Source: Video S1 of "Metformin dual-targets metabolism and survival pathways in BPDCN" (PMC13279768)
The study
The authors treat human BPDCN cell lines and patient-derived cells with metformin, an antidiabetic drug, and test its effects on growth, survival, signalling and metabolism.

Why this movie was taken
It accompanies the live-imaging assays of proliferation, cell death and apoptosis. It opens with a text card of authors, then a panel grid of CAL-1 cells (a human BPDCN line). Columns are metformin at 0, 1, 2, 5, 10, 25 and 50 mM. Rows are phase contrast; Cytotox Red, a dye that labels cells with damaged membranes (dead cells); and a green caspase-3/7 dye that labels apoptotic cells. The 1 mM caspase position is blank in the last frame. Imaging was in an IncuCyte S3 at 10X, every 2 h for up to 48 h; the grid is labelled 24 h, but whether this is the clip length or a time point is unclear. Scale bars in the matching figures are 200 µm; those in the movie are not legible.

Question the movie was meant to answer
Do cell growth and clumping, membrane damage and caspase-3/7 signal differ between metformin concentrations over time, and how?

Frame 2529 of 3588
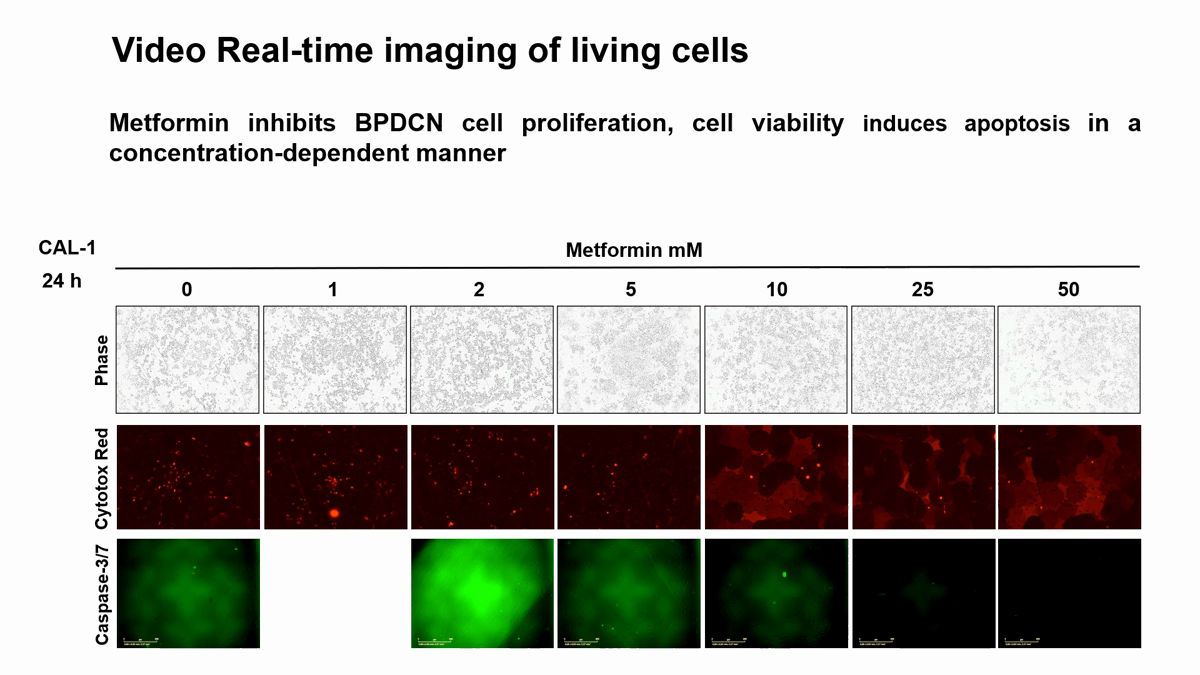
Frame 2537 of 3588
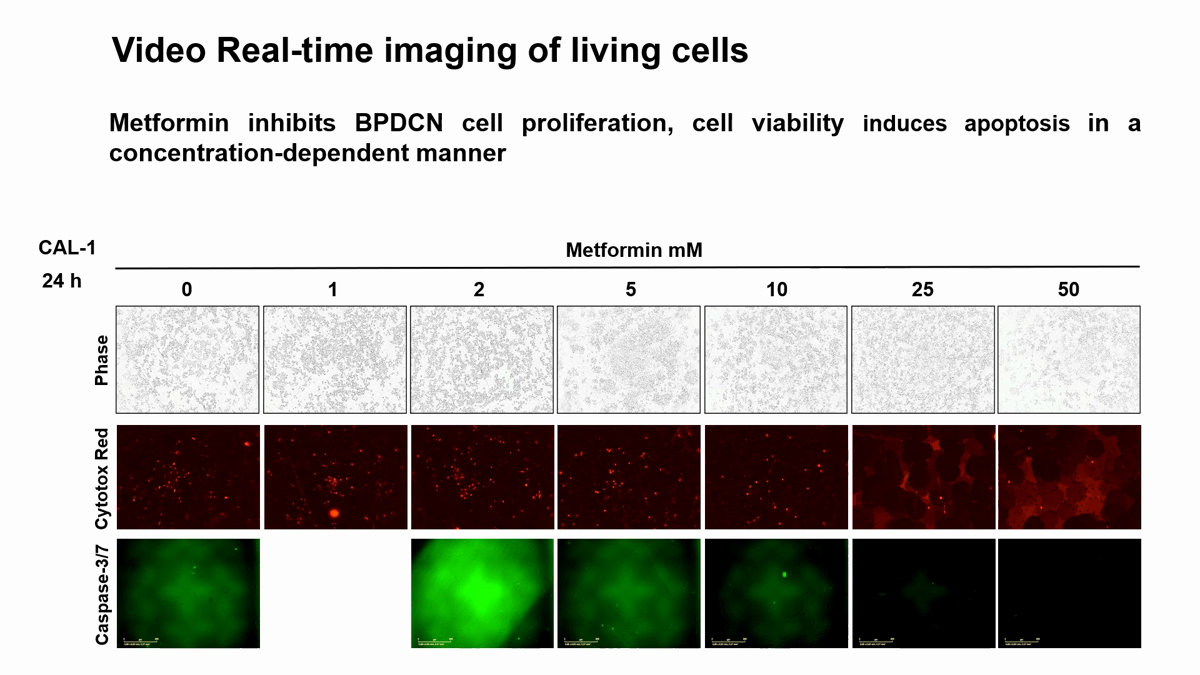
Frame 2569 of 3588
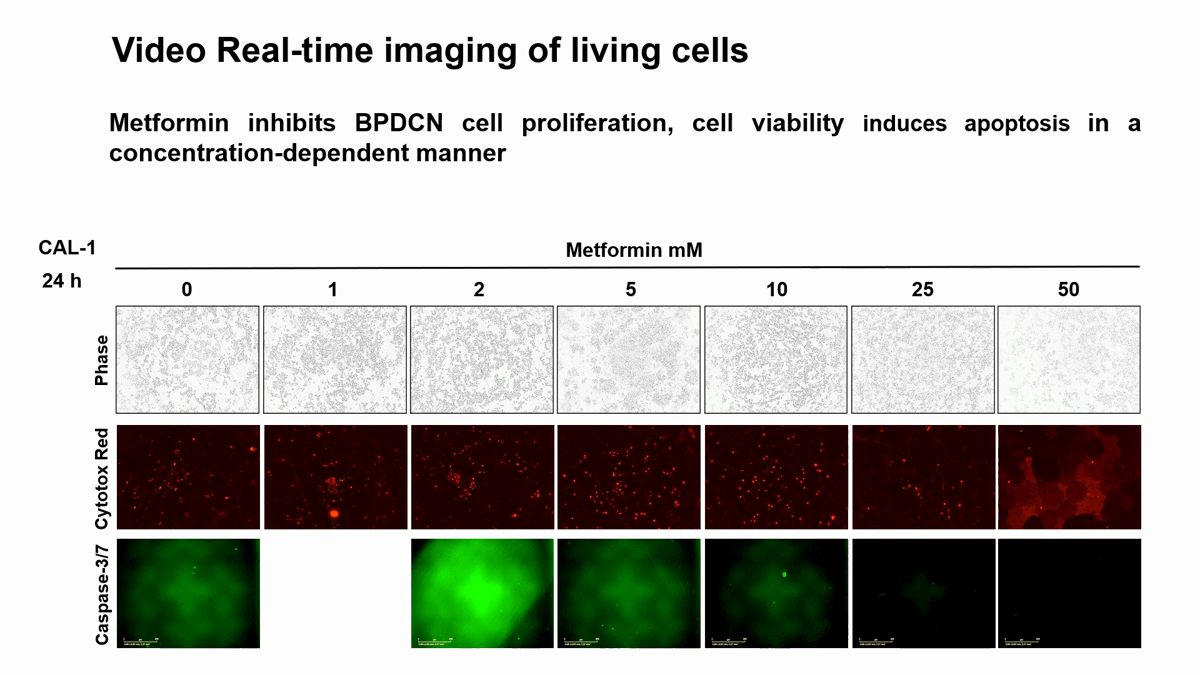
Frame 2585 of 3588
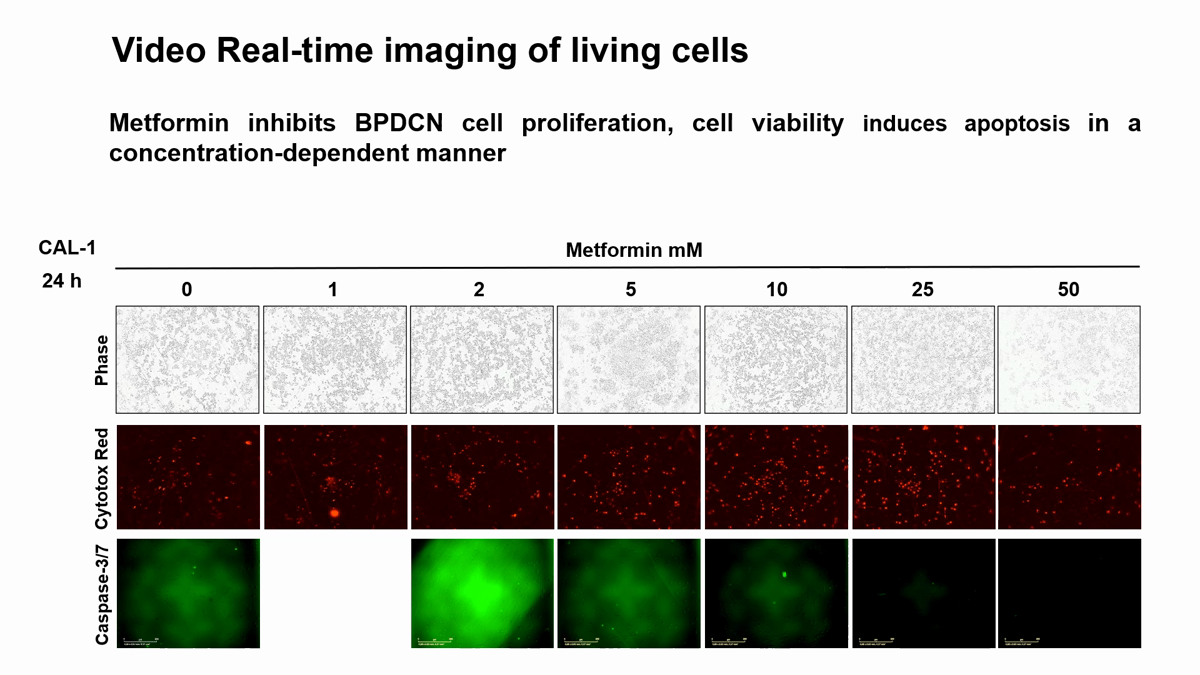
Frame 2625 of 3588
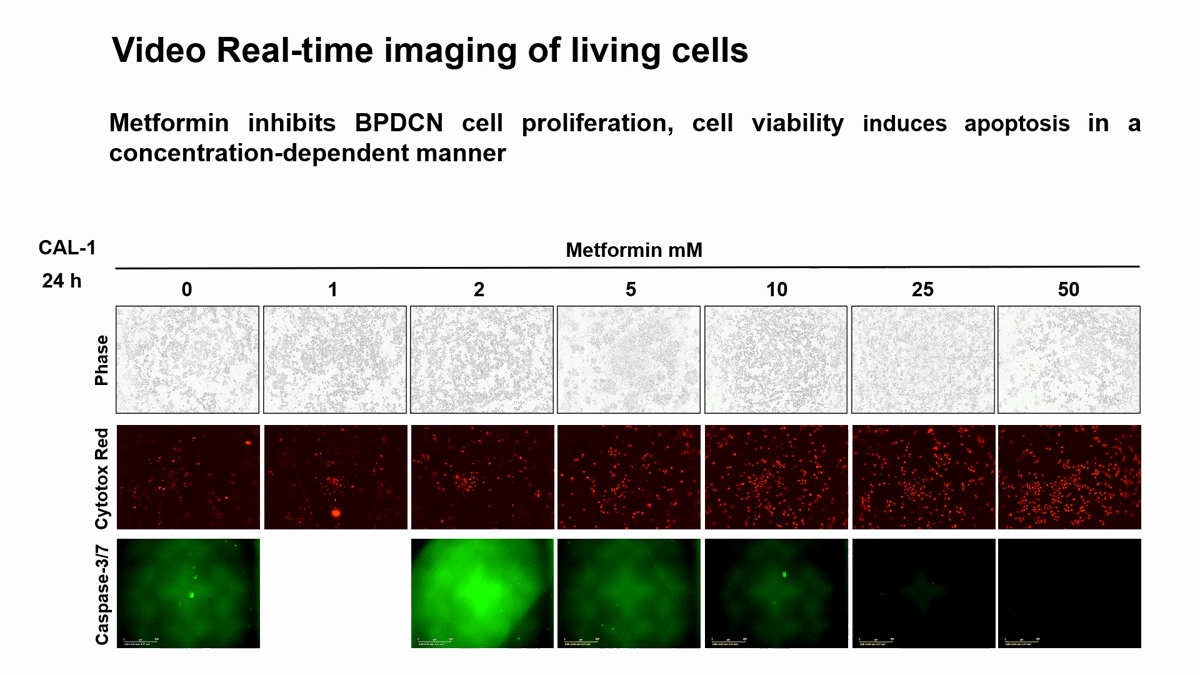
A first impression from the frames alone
Clump coarsening falls at 1 mM metformin, where membrane failure does not rise. Seen: untreated cells go from dispersed, to small clumps, to separate large clumps, to one nearly field-filling aggregate, while 1 mM cells end in large clumps still separated by gaps. The notes' Cytotox Red counts end near 60 at both doses, so aggregation departs from control at a dose with no visible excess death. Inference: collective adhesion, motility or growth is the most drug-sensitive behaviour here, and failed clump fusion is not just a result of killing. Small clumps merging into large ones points to movement and adhesion as well as division. Adhesion by leukaemic cells (integrins, actin) depends on energy and signalling, so partial metabolic restraint could loosen it first. One field per dose and uneven seeding are the main weaknesses.

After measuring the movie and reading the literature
Low-dose metformin slows leukaemia cell clumping
In one filmed field per dose, leukaemia cells given 1 mM metformin gathered into clumps later than untreated cells, a loss of clumping the paper already reports in general, but with one control field and one 1 mM field nobody can say that 1 mM differs from ordinary well-to-well variation.

The decisive test cannot be run: there is one control field and one field at 1 mM, and no other movie. What follows describes those fields.

CAL-1 cells settle as a scattered layer and then draw together into islands that merge. The question was whether 1 mM metformin disturbs this before it kills cells.

Columns of the slide start about one image step apart, so panels seen together are not of the same age and the dose effect is exaggerated. I aligned the clips by step. The fifth untreated image matches the paper's 24 h panel by eye, so each clip probably spans 0-48 h.

After alignment the observation stands. The largest piece at the end covers 94% of the field in control, 79% at 1 mM and 63% at 2 mM. Red spots end at 62 and 65 at 0 and 1 mM, while the same counter finds 281 at 10 mM. Late clump thickness falls from 0 to 1 to 2 mM in four of five segmentation settings; the strictest setting reverses control and 1 mM, partly because the control aggregate is pale inside.

The difference starts early. In the first step control cells condense, median tile coverage falling by 0.34, against 0.04-0.09 in six of six treated fields. When tiles were matched for starting coverage, control fell more than 1 mM in 12 of 12. Tiles of one field are not replicates, and an unusual control well would give the same result. Condensation this early is unlikely to be division or death; movement or adhesion are candidates, but neither was measured.

Parts of the interpretation need softening. Fusion is delayed, not lost: by thickness, 1 mM at the end resembles control about two images earlier. Whether 1 mM adds death is mixed: the eight-well plot rises from about 16 to 25% at 48 h, unstarred, while flow cytometry at 24 h is flat at 1-2 mM. Confluence is nearly unchanged at 1-2 mM. That clumping is the most sensitive behaviour was not shown. The paper's 1 mM panel, which I could not match to the clip, already has fused masses, a mark against.

The paper states that metformin reduced clump formation, so the core phenomenon is reported; timing and low-dose onset are not quantified. Elsewhere metformin increases carcinoma cell aggregation and raises ICAM-1 on leukaemia lines at 2 mM, opposite to what loosened adhesion predicts. A limited search found no paper on slowed self-clumping of leukaemia cells at low dose. The authors' replicate wells, imaged every 2 h, would settle it.

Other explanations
1. Well-to-well variation, settling or plate handling, especially an unusual control well (about 0.4). For: n = 1 per dose, Fig 1A 1 mM panel, early difference all-or-none at k1. Against: order 0, 1, 2, 5 mM at k2 and large dose effect overall.
2. Slower division as main cause at 1 mM (about 0.1). For: metformin is cytostatic in other leukaemia lines (PMC8789909). Against: difference present at k1; Fig 1B confluence about 95-97% of control.
3. Low-grade killing (about 0.1 as main cause). For: Fig 1D, 8 wells, dead cells about 11 to 17% at 24 h and 16 to 25% at 48 h from 0 to 1 mM, read from the plot, unstarred; Fig 1E shows a small drop in viable cells. Against: Fig S1B flow cytometry, n = 3, shows CAL-1 dead cells flat near 15% at 1-2 mM at 24 h; clumping differs earlier.
4. Staggered playback: real, about one step per column, but the gap remains after alignment; rejected as sole cause.
Causes can combine.

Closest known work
Nearest: PMC13279768 (source, opened in passages): same cells, same clips, states reduced clump formation with metformin. Left as new: only the timing (first step) and the possible onset at 1 mM, each from one field.
PMC8789909 (opened in passages): 2 mM metformin for 3 days raises ICAM-1 on AML lines, cytostatic not cytotoxic; same dose range, but it would predict more adhesion, and self-clumping is not reported in the passages read.
PMC6429125 (opened in passages): 20 mM metformin with restricted glucose increases aggregation of FaDu carcinoma cells through integrin beta1; opposite direction, adherent cells.
PMC8665410 (abstract only): metformin-treated preosteoblasts increase myeloma cell attachment; different partners, opposite direction.

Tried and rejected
Threshold 20 segmentation: goes against the reading (1 mM thicker than control at k7); the pale centre of the control aggregate is partly lost, but it is reported. Autocorrelation length: supports the order at k1 and k4 (4.2, 3.8, 3.6 and 6.1, 5.6, 4.6 px at 0, 1, 2 mM), against it at k3 (5.6 control, 7.8 at 1 mM), and erratic late. Largest piece at early steps: rejected, loosely touching cells join (0.75 at k0). Same-slide-frame comparison: rejected for staggered starts. Swap of field between 0 mM k0 and k1 (correlation only 0.47): unlikely, same scratches visible.

